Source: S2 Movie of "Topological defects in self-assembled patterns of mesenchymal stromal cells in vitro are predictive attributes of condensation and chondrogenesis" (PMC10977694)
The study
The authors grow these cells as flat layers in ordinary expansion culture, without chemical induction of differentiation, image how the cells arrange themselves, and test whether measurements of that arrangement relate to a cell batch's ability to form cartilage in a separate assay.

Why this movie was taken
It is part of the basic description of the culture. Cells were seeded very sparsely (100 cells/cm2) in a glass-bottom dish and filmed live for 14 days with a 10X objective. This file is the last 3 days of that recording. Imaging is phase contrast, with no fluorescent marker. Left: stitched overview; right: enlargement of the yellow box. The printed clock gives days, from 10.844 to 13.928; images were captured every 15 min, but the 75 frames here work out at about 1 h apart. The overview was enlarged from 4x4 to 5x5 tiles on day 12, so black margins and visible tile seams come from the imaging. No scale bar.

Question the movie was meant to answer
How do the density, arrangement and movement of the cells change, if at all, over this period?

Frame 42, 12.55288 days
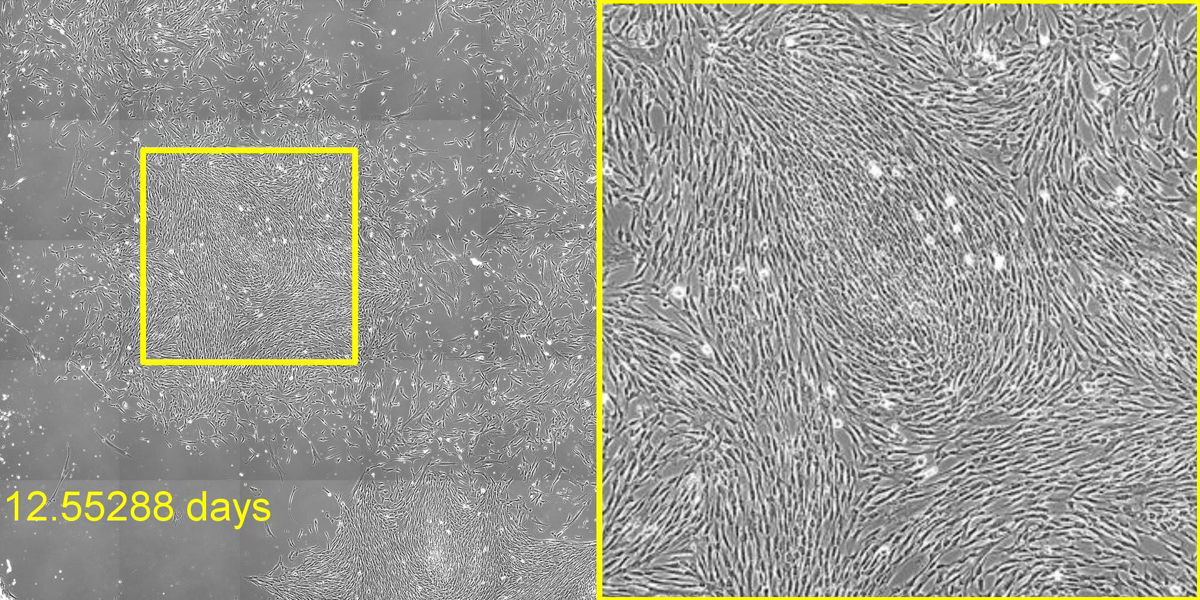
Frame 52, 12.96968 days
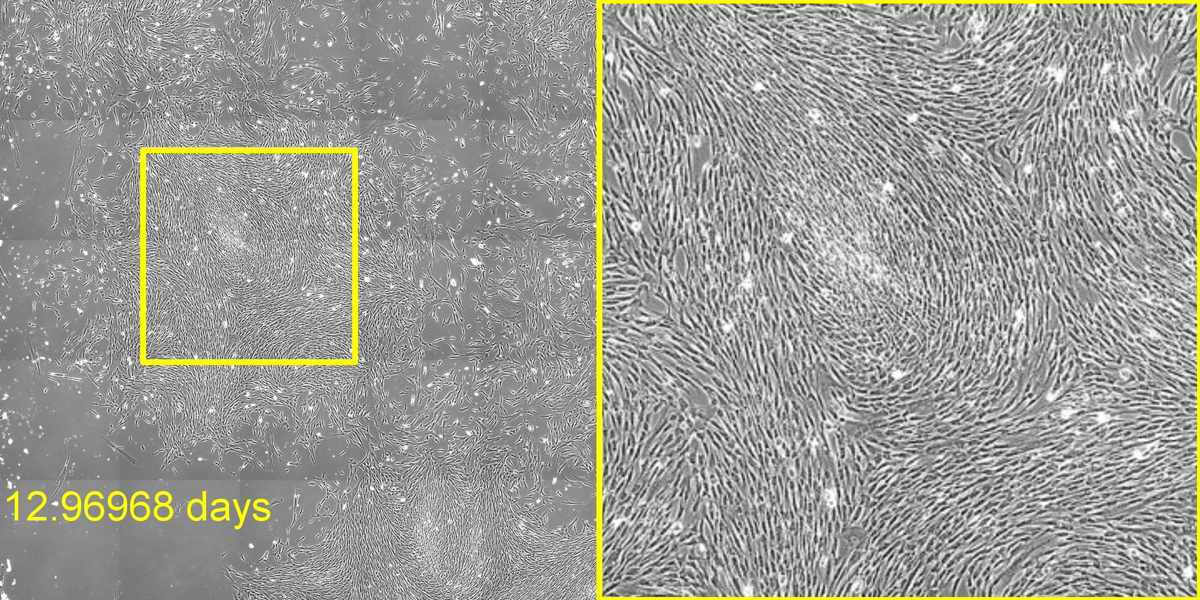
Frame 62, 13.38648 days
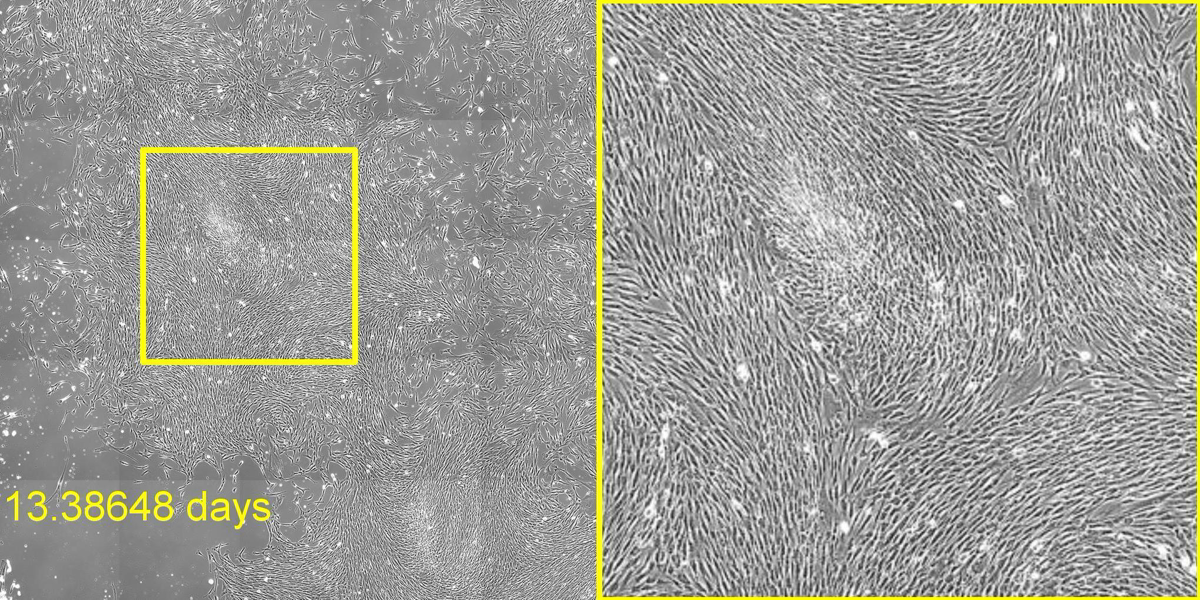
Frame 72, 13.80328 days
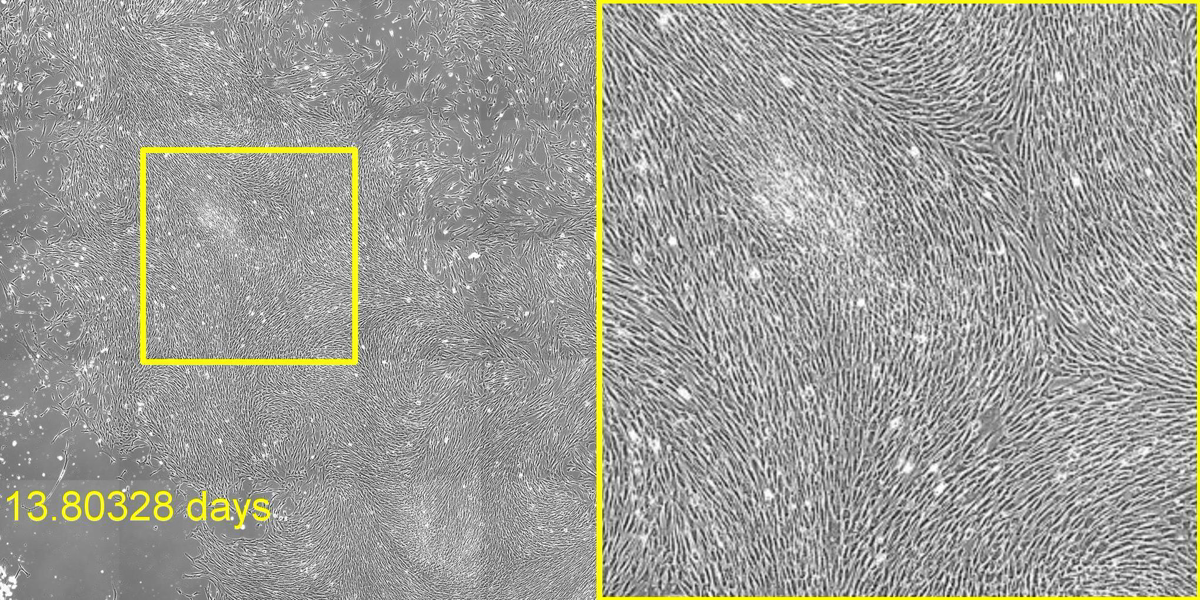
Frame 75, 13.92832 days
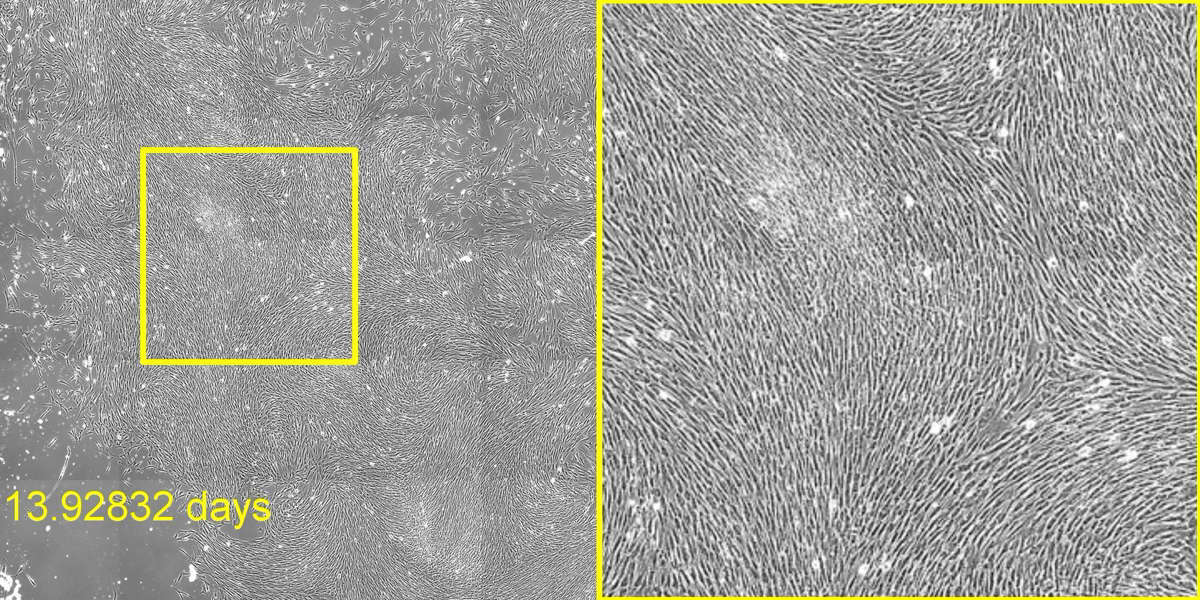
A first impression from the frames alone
A +1/2 and a −1/2 orientation mismatch cancel inside a nearly confluent human stromal sheet. Seen: long spindles wrap sideways beneath the core above a three-way junction until about day 13.0. Cells between the two features then become short, hard-to-read profiles, and by about day 13.3-13.5 both features are replaced by steep, near-parallel cells joining the lower stream. Established: such pairs can annihilate in active nematics and myoblast sheets. Inference: the collective pattern is still remodelling at near-full coverage, so arrangement measurements taken on one day may depend on whether such an event has happened. This matters for a study that uses arrangement as a predictor.

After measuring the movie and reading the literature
Two opposite alignment flaws meet and vanish
In one crowded sheet of human marrow stromal cells, a comet-shaped and a three-way flaw in cell alignment came together and disappeared within hours, while the dense bright patch beside them stayed.

This rests on one event in one recording; S1 is the same recording. Depth was not imaged and cell flow could not be measured, so cause is untested.

Elongated cells in a crowded sheet line up like matchsticks. Where streams cannot match, the pattern has a flaw: a comet (+1/2) or a three-way junction (-1/2). The first reader proposed that one of each met and cancelled below the bright core. I measured the alignment field with a detector that recovers both types from synthetic images.

The event is there. Both flaws are found in 28 of 28 frames from 32 to 59 and are lost together. The last frame with a pair is 58, 59 or 65 depending on smoothing, days 13.22-13.51. Loops of radius 135 and 150 px around the pair carry zero net charge in 32 of 32 frames, so neither flaw left alone. The gap then regains order in one new direction. Two other junctions stay detected in 44 of 44 frames, and image shifts are below one pixel.

Several measurements limit the claim. The approach is uneven, the last hours are poorly readable, and pairs flicker at fine smoothing. Cell stacking that hides a surviving comet is possible, about 12%; the junction's simultaneous loss, the single-direction spectrum and the zero charge around the core speak against it. The comet seems to move tail first, as contractile sheets predict, but relative to the core it hardly moves in frames 50-59; the junction does the closing. I therefore do not claim self-propulsion.

The reader's inference that arrangement scores depend on the day is partly supported. Around the pair, variance of coherency falls from 0.0277 to 0.0078 across the merger. The larger fall over the whole view came mostly earlier and elsewhere: with that area masked it had already dropped from 0.0218 to 0.0082 by frame 54.

The source paper shows aggregates at positive flaws in fixed wells and uses this variance as a predictor, without following flaws over time. Annihilation itself is well known: myoblast sheets and endothelial layers under flow. What is left is a new cell type and one suggestive detail: the bright patch remains at least 9 h after its neighbouring comet is gone, whereas in C2C12 sheets bilayers arose at comets that survived. Whether the patch is a condensation was not tested here.

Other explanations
1. Stacked cells hide a +1/2 that is still present, about 12%. For: bright core, short profiles, near-isotropic spectrum at frame 61. Against: the -1/2 goes at the same time, the gap returns to one peak and not two crossed peaks, and loops around the core at r=110-170 read 0 from frame 62. Decisive test (confocal depth) cannot be run here.
2. Separate exits through the edge, under 2%. Against: zero enclosing charge in 32 of 32 frames.
3. Drift, seam, re-tiling or focus, under 2%. Against: sub-pixel shifts, re-tiling a day earlier, two control defects unaffected.
4. Smoothing artefact, about 2%. Against: same outcome at sigma 13, 18, 24 and in the parent movie; only the time changes.
On mechanism, if annihilation is accepted: self-propulsion, movement with the contracting core, and elastic attraction are not separated by these data.

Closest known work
Nearest: PMC10019763 (opened, passages). C2C12 myoblast sheets: after confluence mobile +1/2 defects move tail first and annihilate with -1/2; density falls; bilayers form at stationary, surviving +1/2 defects (14 of 15). Same: +1/2 and -1/2 annihilation in a confluent spindle-cell sheet. Different: human marrow stromal cells; here tail-first self-propulsion is not shown; and the dense patch sits beside a +1/2 that was lost.
PMC13594122 (opened, passages): primary myoblasts; a +1/2 followed to a -1/2 until annihilation, defect density falling. Nearly the same event in another cell type.
PMC12518141 (opened, passages): endothelial layers under imposed flow; pairs annihilate during ordering.
Source PMC10977694 (opened): aggregates at positive defects, fixed samples.
Duclos 2014 and 2016: seen only as citations, not opened.
Left as new: the cell type, and a dense patch that remains after its neighbouring +1/2 has gone (1 event).

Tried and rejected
Tail-first contractile motion of the +1/2: suggested by polarity, withdrawn after subtracting core motion.
Attributing the whole-zoom fall in variance of coherency to this event: withdrawn, since most of the fall precedes it with the box masked.
Cell flow by patch matching: correlation about 0.1-0.2 in the gap, unusable.
Core formation time: brightness before about frame 48 is dominated by rounded bright cells.
Falling defect number as annihilation alone: net box charge at sigma 24 goes from -4 (frame 44) to -2, so some defects left or were lost to detection.
The second colony in the overview was not analysed.

